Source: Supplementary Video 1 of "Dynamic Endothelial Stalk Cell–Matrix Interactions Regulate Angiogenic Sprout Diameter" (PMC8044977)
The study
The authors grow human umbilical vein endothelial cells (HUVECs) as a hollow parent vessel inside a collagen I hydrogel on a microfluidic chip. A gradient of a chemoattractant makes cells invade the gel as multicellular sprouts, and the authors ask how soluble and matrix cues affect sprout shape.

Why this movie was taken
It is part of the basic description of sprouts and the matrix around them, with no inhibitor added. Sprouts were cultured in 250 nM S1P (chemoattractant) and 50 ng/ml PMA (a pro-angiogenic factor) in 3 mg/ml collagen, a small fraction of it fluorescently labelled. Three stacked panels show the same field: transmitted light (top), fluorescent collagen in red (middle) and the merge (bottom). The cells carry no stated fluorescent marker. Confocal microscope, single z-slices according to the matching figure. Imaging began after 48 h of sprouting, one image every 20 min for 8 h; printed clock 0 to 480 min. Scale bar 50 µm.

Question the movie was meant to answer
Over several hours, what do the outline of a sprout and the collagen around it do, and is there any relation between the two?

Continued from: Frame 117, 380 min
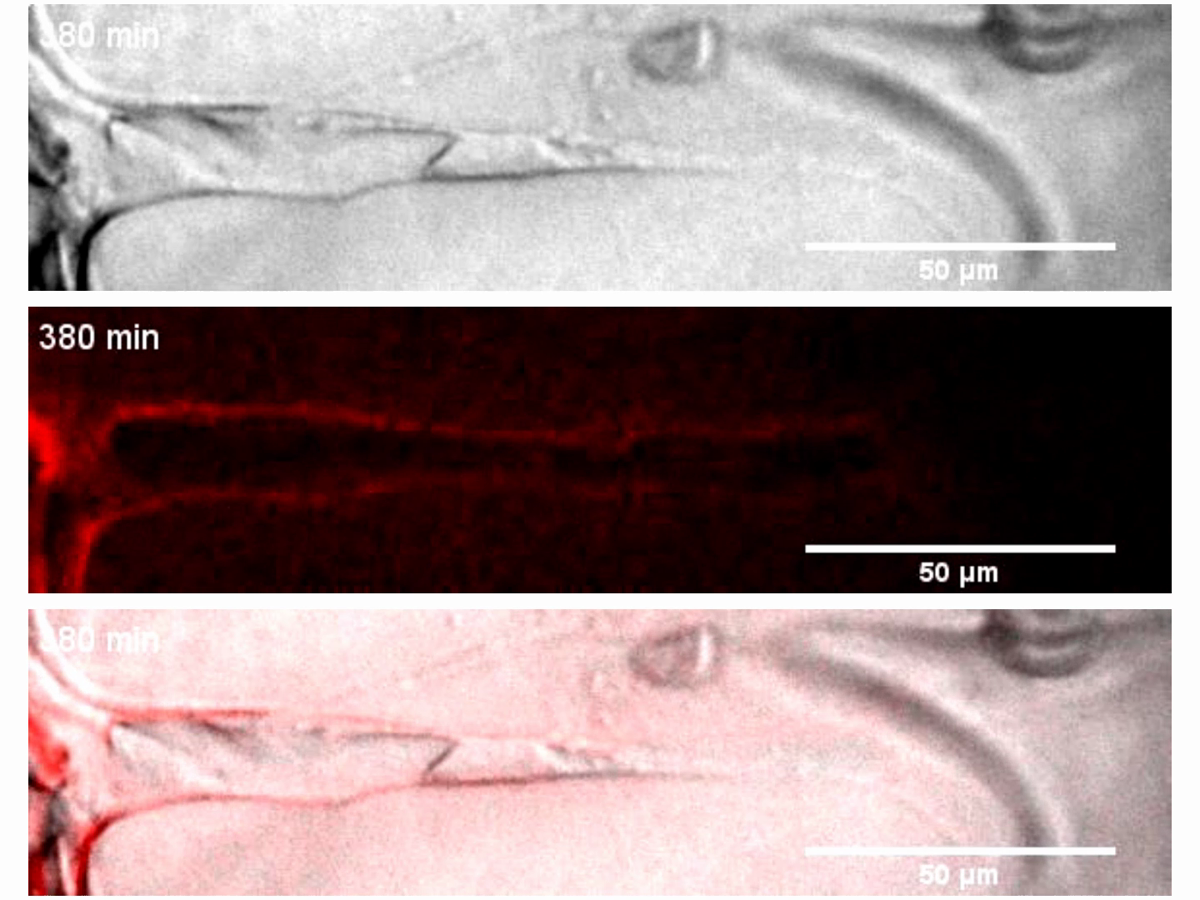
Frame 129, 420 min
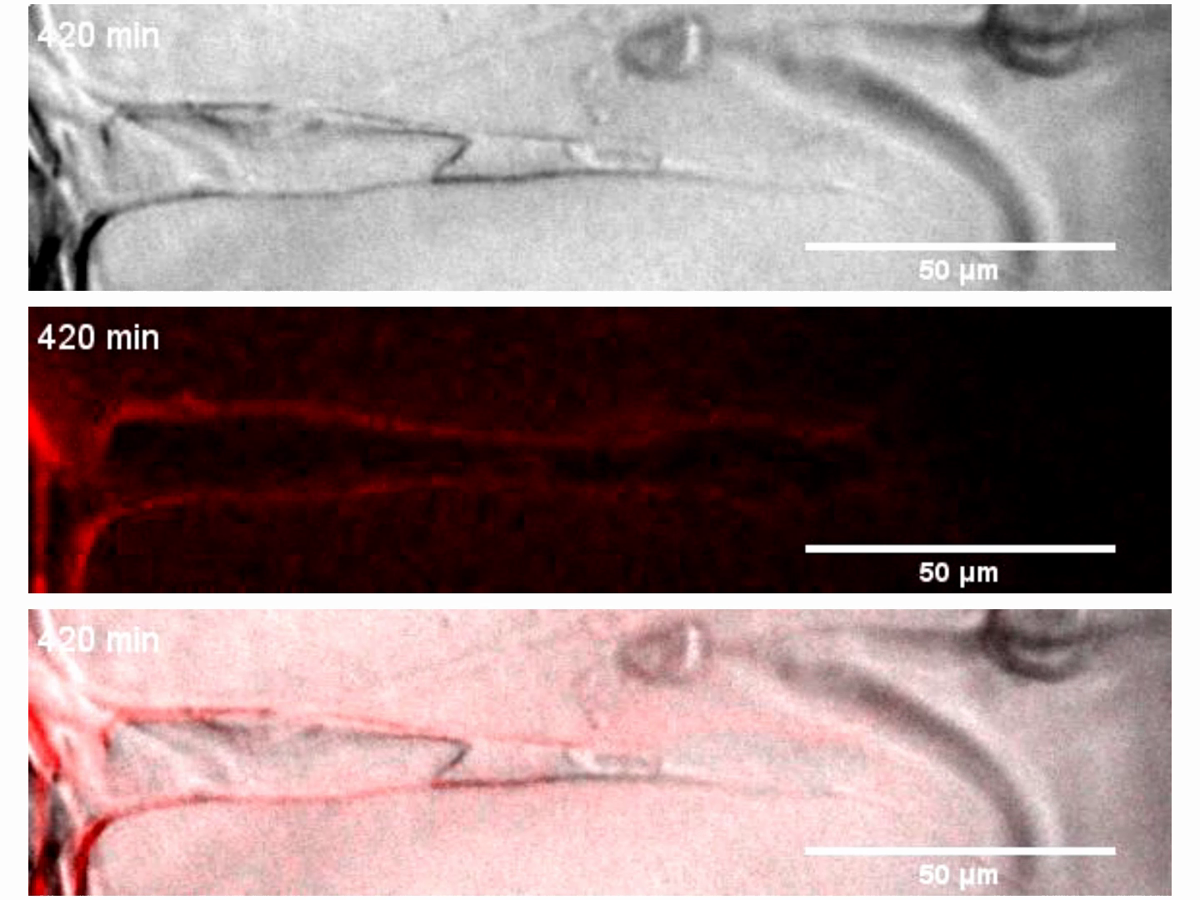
The sprout keeps sliding its internal border tipward while its distal part is remodelled. The partition moves another 1.5–2 µm although gel landmarks shift 0.2–1.7 µm vesselward, so it advances relative to the gel, as a follower cell or expanding lumen would. The folds near the tip become a box-like segment reaching several micrometres farther, probably a cell contact or membrane compartment. Beyond it, the fine process can be traced roughly 15–20 µm farther by 420 min. This may be protrusion, but a faint separate line already lay on its path at 360–400 min, so focus could explain much of it.

The matrix changes in the same places. The stalk's lower corner flattens and the collagen step beside it smooths, a second reversible match, while the lane along the near stalk keeps its width. Around the distal segment the collagen-poor lane, straight at 380 min, bows outward on its upper side from 400 min. The thin process follows the lane's lower border, so it may be one edge of a broader extension lying mostly outside the slice.

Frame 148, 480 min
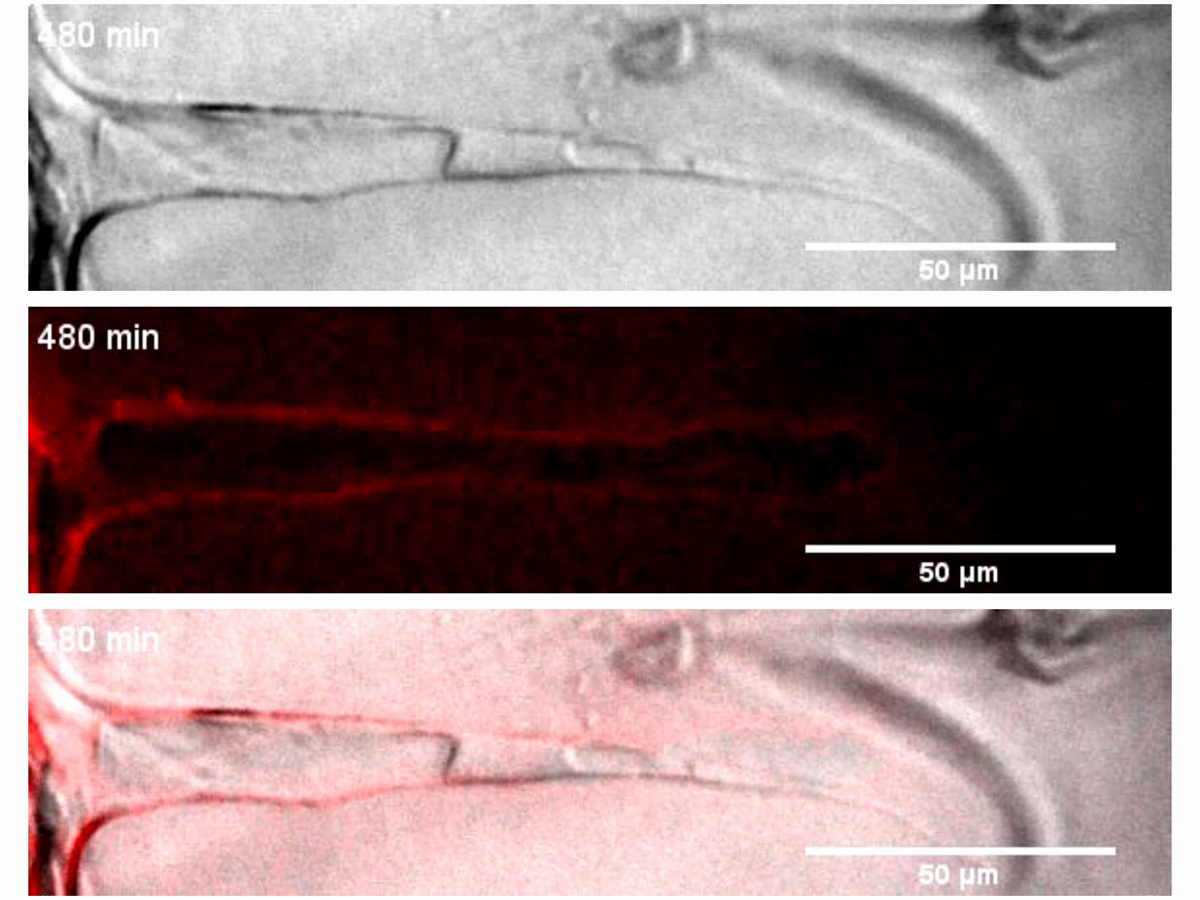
The sprout's internal border turns upright because its lower end catches up with its upper end. Between 420 and 460 min the lower contact advances about 3 µm while the upper contact stays nearly in place. By 480 min the whole border has moved back about 1.5 µm, but so has the gel. Relative to the gel, the lower end has gained about 3 µm and the upper end has lost almost nothing. Since 140 min the two ends have moved in turn and at times together. That fits a follower cell creeping along the tip cell, one contact at a time, at least as well as a junction merely swinging under tension. An expanding lumen remains possible.

The box near the tip opens into a stepped edge by 440 min, and the fine process becomes sharp and traceable about 12 µm farther, joining the course of the faint line seen earlier and curving toward the distal cell. Its rapid appearance leaves both protrusion and entry into the slice possible.

A sharp upper cell edge now lies directly on the collagen line for most of the stalk. Behind the partition, the lower cell edge bows outward by roughly 0.5 µm and the collagen bends with it. Over 8 h, the sprout barely lengthens as a whole, but its near lane widens from about 9 to 13 µm, nearly all between 80 and 300 min. Collagen repeatedly follows the outer edge, sometimes reversibly. This supports local mechanical coupling, but without inhibition or finer timing the movie cannot separate pushing, pulling and proteolysis.

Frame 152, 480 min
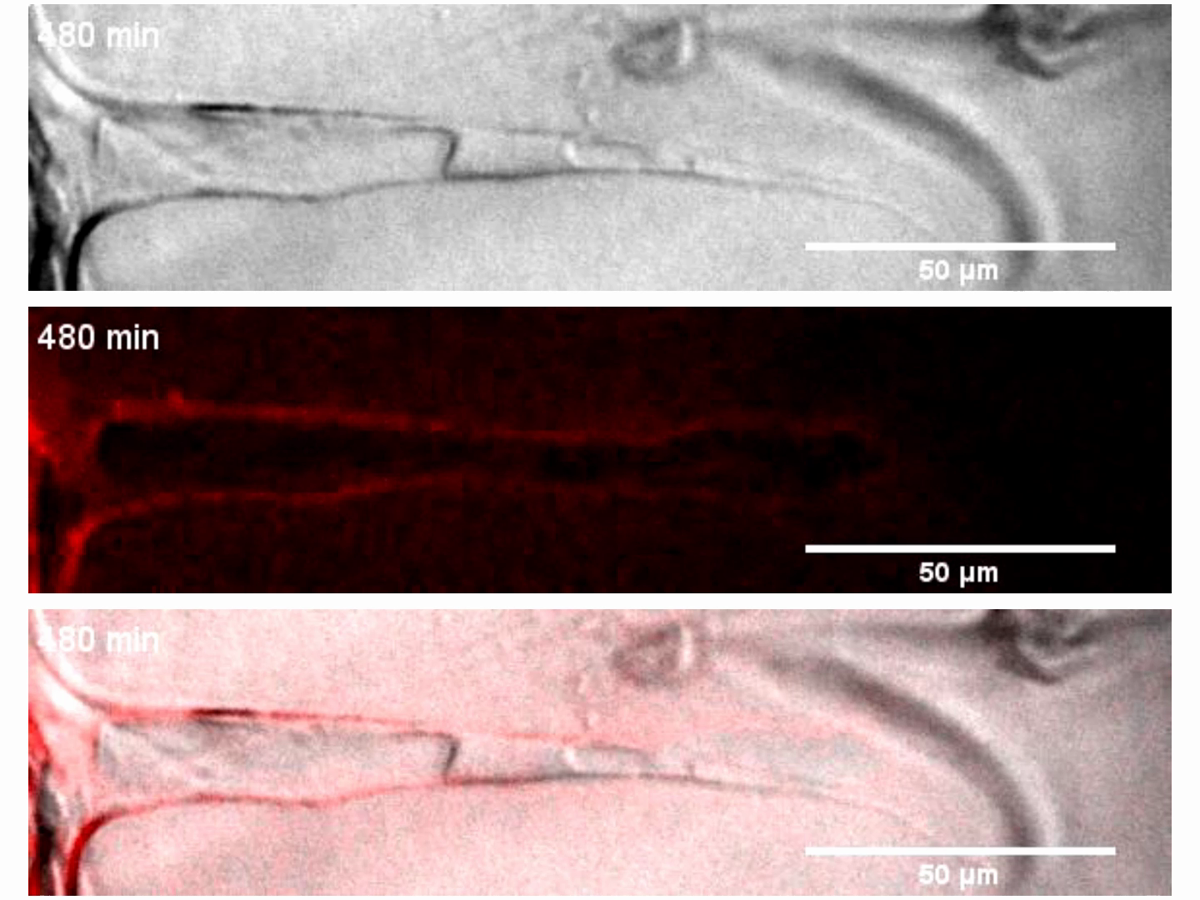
The sprout has not changed, because the clock still reads 480 min: this is the same final time point held on screen, so the stillness says nothing about whether the cells or matrix have come to rest.

The end state does refine one point. Along the stalk, the cell edges and the collagen lines coincide closely. Distally they part: the fine process follows the lower border of the collagen-poor lane, while most of the lane beside it contains no visible cell. The process also continues about 10 µm past the lane's blunt end. A thin protrusion may thread between fibres without clearing a path, with the wider lane behind it made by a cell body outside this slice or by an earlier extension. However, the collagen signal fades in that region, so a narrow lane there could go undetected. The coupling between outline and matrix is therefore well supported for the stalk, but not for the tip.

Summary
The endothelial cells occupy a collagen-poor lane bordered by collagen-rich edges. From other work, tip cells pull fibres into a dense layer around themselves, stalk cells push and pull more locally as they shuffle back and forth (PMC4763258), and S1P sends the collagen-cutting protease MT1-MMP to the endothelial cell surface (PMC3338915). None of these activities is labelled here.

At 0 min the sprout already tapers over 90 µm from its parent vessel. Over 8 h it mostly changes shape. By 140 min an internal partition, probably a cell border or lumen edge, spans the stalk. It advances in steps: its upper end moves by 200 min, its lower end by 260 min, both from 340 to 420 min, and its lower end again by 460 min, which leaves it upright.

The lane does not stay fixed. Along the near stalk it is about 8.7 µm wide until 80 min, 10.4 µm at 140 min, 12 µm at 260 min and about 13 µm from 300 min on, though a change in slice depth could contribute. The main tip gains only a little by 260 min. A fine process is traceable much farther by 420–480 min, through protrusion, entry into focus or both.

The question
The movie answers this partly. The outline keeps changing, and on the lower side of the stalk the collagen border usually lies within about 1 µm of the cell edge. Both bulge at the same spot at 140 min and flatten by 180 min. Both move outward about 1 µm between 200 and 260 min. Both show the lower corner at 380 min and smooth by 420 min. The shape match is consistent from 220 min onward but weak and variable before that.

The match is imperfect elsewhere. The cell edge bulges at 100–120 min without a clear collagen bend, and the collagen bend is shallower than the cell's corner at 320 min. From about 100 to 340 min the upper collagen line lies 2–5 µm outside the dark edge, which is probably internal; a sharp cell edge lies along most of it by 440 min. Distally the lane is wider than any visible cell. The association is therefore good for this stalk, but its cause is not known. With one sprout, one slice and no inhibitor, pushing, pulling, proteolysis and guidance by the matrix cannot be separated.

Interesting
The internal partition moves by roughly 12–15 µm relative to nearby gel from 140 to 480 min while the main tip barely advances. Its two ends often move in turn. Followers may be creeping along the tip cell, as endothelial cells overtake one another in other sprouts (PMC6594931), or a lumen may be expanding. I am confident of the movement but not of its identity. VE-cadherin, membrane and lumen-dye imaging in three dimensions would tell.

Between 60 and 80 min the distal cells' protrusion disappears and the distal gel falls back about 1.5 µm toward the vessel, as if tension were released. My confidence is low to moderate, since the slice may also have changed depth. Bead tracking in three dimensions would test it.

The distal lane contains little visible cell from 0 to 480 min, with the fine process along its lower border by the end. It may be a retained tunnel from an earlier extension, or hold an out-of-focus cell. In the paper's nocodazole movie a faint line stays in the gel after a stalk has thinned away, so such traces can persist. My confidence is low. Whole-volume membrane imaging, then checking whether the lane survives cell removal, would test this.

Gel and distal landmarks shift vesselward by about 6–10 µm and the vessel wall by about 4–6 µm. Cells may be compacting the gel between them, but gel and wall also shift vesselward in the nocodazole movie, so drift or relaxation of the whole chip could explain much of it. My confidence is low. Embedded beads, a cell-free reference region and actomyosin inhibition would separate these.

